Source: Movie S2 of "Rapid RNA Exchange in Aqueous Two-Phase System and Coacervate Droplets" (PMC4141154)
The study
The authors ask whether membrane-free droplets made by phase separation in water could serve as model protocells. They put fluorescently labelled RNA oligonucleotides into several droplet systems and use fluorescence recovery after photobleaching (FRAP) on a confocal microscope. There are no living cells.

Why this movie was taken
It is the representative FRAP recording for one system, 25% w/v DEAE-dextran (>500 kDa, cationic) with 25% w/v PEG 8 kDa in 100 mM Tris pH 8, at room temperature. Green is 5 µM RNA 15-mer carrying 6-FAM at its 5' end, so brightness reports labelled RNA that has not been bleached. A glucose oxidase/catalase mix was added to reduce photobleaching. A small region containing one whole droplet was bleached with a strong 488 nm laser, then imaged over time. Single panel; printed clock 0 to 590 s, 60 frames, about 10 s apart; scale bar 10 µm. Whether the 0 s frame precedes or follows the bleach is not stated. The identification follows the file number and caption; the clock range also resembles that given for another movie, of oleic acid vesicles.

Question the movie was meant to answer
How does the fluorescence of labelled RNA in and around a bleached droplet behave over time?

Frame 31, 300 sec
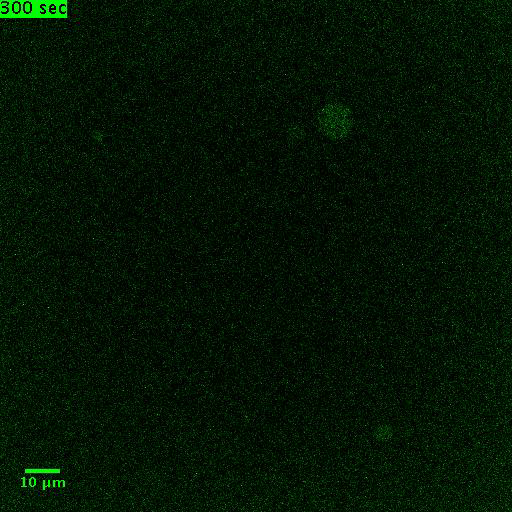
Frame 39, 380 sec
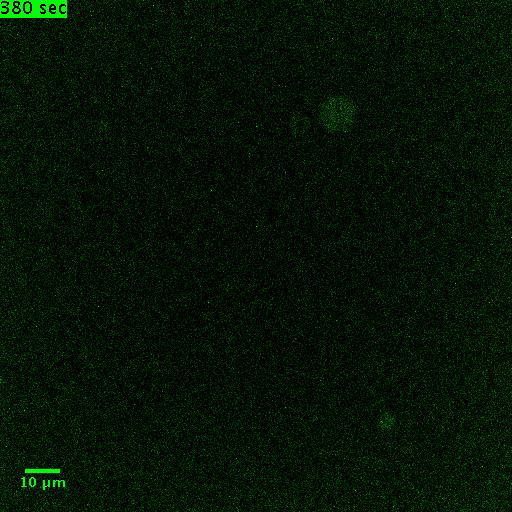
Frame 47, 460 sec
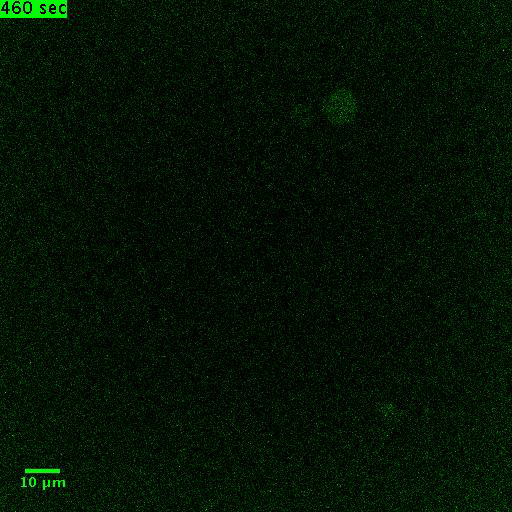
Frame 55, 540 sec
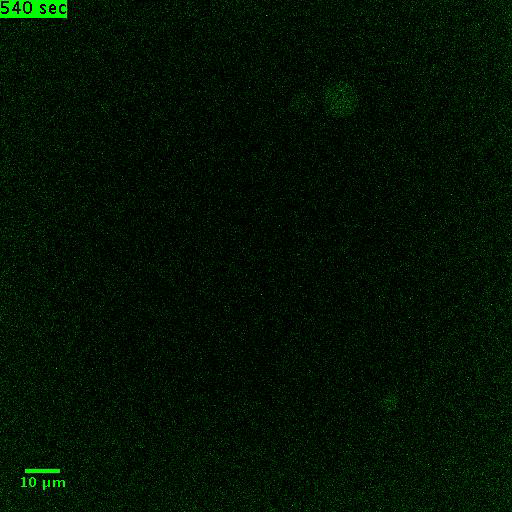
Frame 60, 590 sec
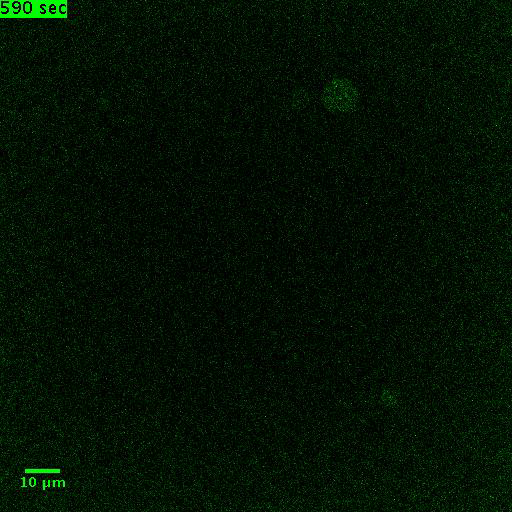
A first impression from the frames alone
One droplet appears hollow: RNA forms a ring around a dimmer core that neither the large droplet nor the small edge droplet shows. The neighbour looks like a faint filled spot early on. Later it looks wider, roughly 5 to 6.5 µm, and a ring is discernible at about 380 s and in several frames from 540 s on, clearest at 550 s. Droplets in one mixture at equilibrium should share a composition, so a ring in only one suggests an enclosed PEG-rich pocket (a droplet within a droplet) or RNA held at an interface. Vacuoles are known in other polyelyte-rich droplets after changes in composition, salt or temperature. The pocket may be old and revealed as the focal plane nears the droplet's middle, or new. A compartment inside a membrane-free protocell model would be notable. The signal is close to noise.

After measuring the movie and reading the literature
One RNA-rich droplet contains a dark, off-centre pocket
When frames are aligned and averaged, one of three measurable RNA-rich droplets shows a dark off-centre pocket, plausibly the other polymer liquid trapped during mixing, since similar dark inclusions appear in another sample of the same paper.

What the core contains, and whether it is old or new, cannot be tested here: no PEG, dextran or enzyme label and no z-stack. What can be tested is the image, and the ring is real.

One of three measurable droplets is hollow. Tracked with a filled-disc template and averaged, frames 37-48 and 49-60 each show a bright crescent round a dark spot, while the bleached and edge droplets are filled. Sixty synthetic filled droplets never gave a dip deeper than 2.1 grey levels; the real one is 5.1. A core chosen in half the frames reappears in the other half.

Two details change the reading. The core is off-centre, with a thick shell opposite, which suits an enclosed pocket better than RNA lining an interface. And it emerges: core signal falls from 91% to 39-49% of shell excess while radius rises from 8.2 to 11.1 px, with controls steady. Had the late hollow shape been present throughout, it would have been obvious early; none of 40 simulations looked as filled or as small as the real droplet in frames 4-24.

Emergence could mean the droplet drifted into the focal plane, or that the pocket grew. Excess signal relative to bulk doubles, more than swelling alone would give, which favours drift. Against drift, shell brightness stays flat rather than rising, and below both controls. I prefer drift only modestly.

The pocket is most simply PEG-rich liquid. The dextran/PEG sample has round dark inclusions in RNA-rich domains, plain in Figs 1a and S7, and the text says vortexing disperses each phase in the other and that DEAE-dextran mixtures coalesce slowly. A trapped pocket is expected; each liquid can have its equilibrium composition while their arrangement does not. That is analogy from another mixture: no other movie shows this one. Faint droplets elsewhere peak at the centre, which is indirect evidence against defocus. A glucose-oxidase-rich core is possible, since that enzyme coacervates with DEAE-dextran and was present, but salt and polymer excess make it unlikely.

The paper shows this neighbour only as a faint spot in Fig. 1b and does not discuss it in the passages read. The nearest result is the paper's own dextran/PEG inclusions; vacuoles and core-shell droplets are known in related systems. What remains new is one small example in DEAE-dextran and its gradual appearance. Labelled z-stacks over time would settle contents and age.

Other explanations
1. Noise or registration artefact: under 2%; excluded by 60 null droplets, half-frame validation and 40 constant-hollow simulations.
2. Pocket of the same liquid newly formed or growing: about 30% overall (the 40% branch above). For: emergence and widening are real; flat shell brightness. Against: neither control changes; slide sealed; the droplet would have to gain RNA. Needs a z-stack; cannot be run.
3. RNA held at an interface: about 4%. Against: eccentric core and one thick side; the other two droplets are uniform to the edge.
4. Third phase or solid inside, for example a glucose-oxidase/DEAE-dextran coacervate poor in RNA, or debris: about 10%. For: 1 mg/mL glucose oxidase at pH 8; the pair coacervates at pH 6.5-8.5 in dilute buffer. Against: 100 mM Tris and large polymer excess; higher ionic strength dissolves it. Needs labelled enzyme; cannot be run.
5. Gas bubble, or shadow of an unlabelled object above: about 6%. Against: the core travels with the droplet. A travelling companion is not excluded.
6. Defocus ring: about 3%. Faint small droplets in S1 and S4 (9 of 9 checked, plus one brighter) peak at the centre; those are other mixtures and in S1 another magnification, so this is indirect.
7. Bleaching footprint: under 2%. Halo fades early; the core strengthens later.

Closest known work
Nearest: PMC4141154 (opened; the source): round dark inclusions in RNA-rich dextran/PEG domains (Figs 1a, S7) and PEG-rich pockets in Fig. 3. Left as new: one such inclusion in a 6 µm DEAE-dextran/PEG droplet, and its emergence over about 5 min.
PMC8179374 (opened by passage): GOx/DEAE-dextran coacervates; shares two ingredients; homogeneous unless ATP/polylysine is added; no PEG or RNA.
PMC12348698 (opened by passage): dextran/PEG droplets armoured with oil; its references list Beldengré et al. 2019 on W/W/W multiple emulsions (title only).
PMC10847435 (opened by passage): core-shell compartments from multiple phase separations driven by evaporation, unlike this sealed slide.
PMC10275875 (opened by passage): dilute vacuoles in DNA droplets, enzyme driven.
PMC4756681 and PMC8894376 (search abstracts only): field-driven vacuoles in polylysine/DNA coacervates; RNA-induced hollow protein condensates.

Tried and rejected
Centred radial profiles underestimate the effect because the core is off-centre. Noise rejected. Tracking blur as the cause of the filled early look rejected. Defocus tested indirectly on faint S1 and S4 droplets. The automatic inclusion count was contaminated by clock and scale-bar text and is not used. No coupling between core position and the direction to the big droplet: core stays near +x while that direction rotates. No hollow DEAE-dextran/PEG/RNA droplet found in eight searches of the open corpus.

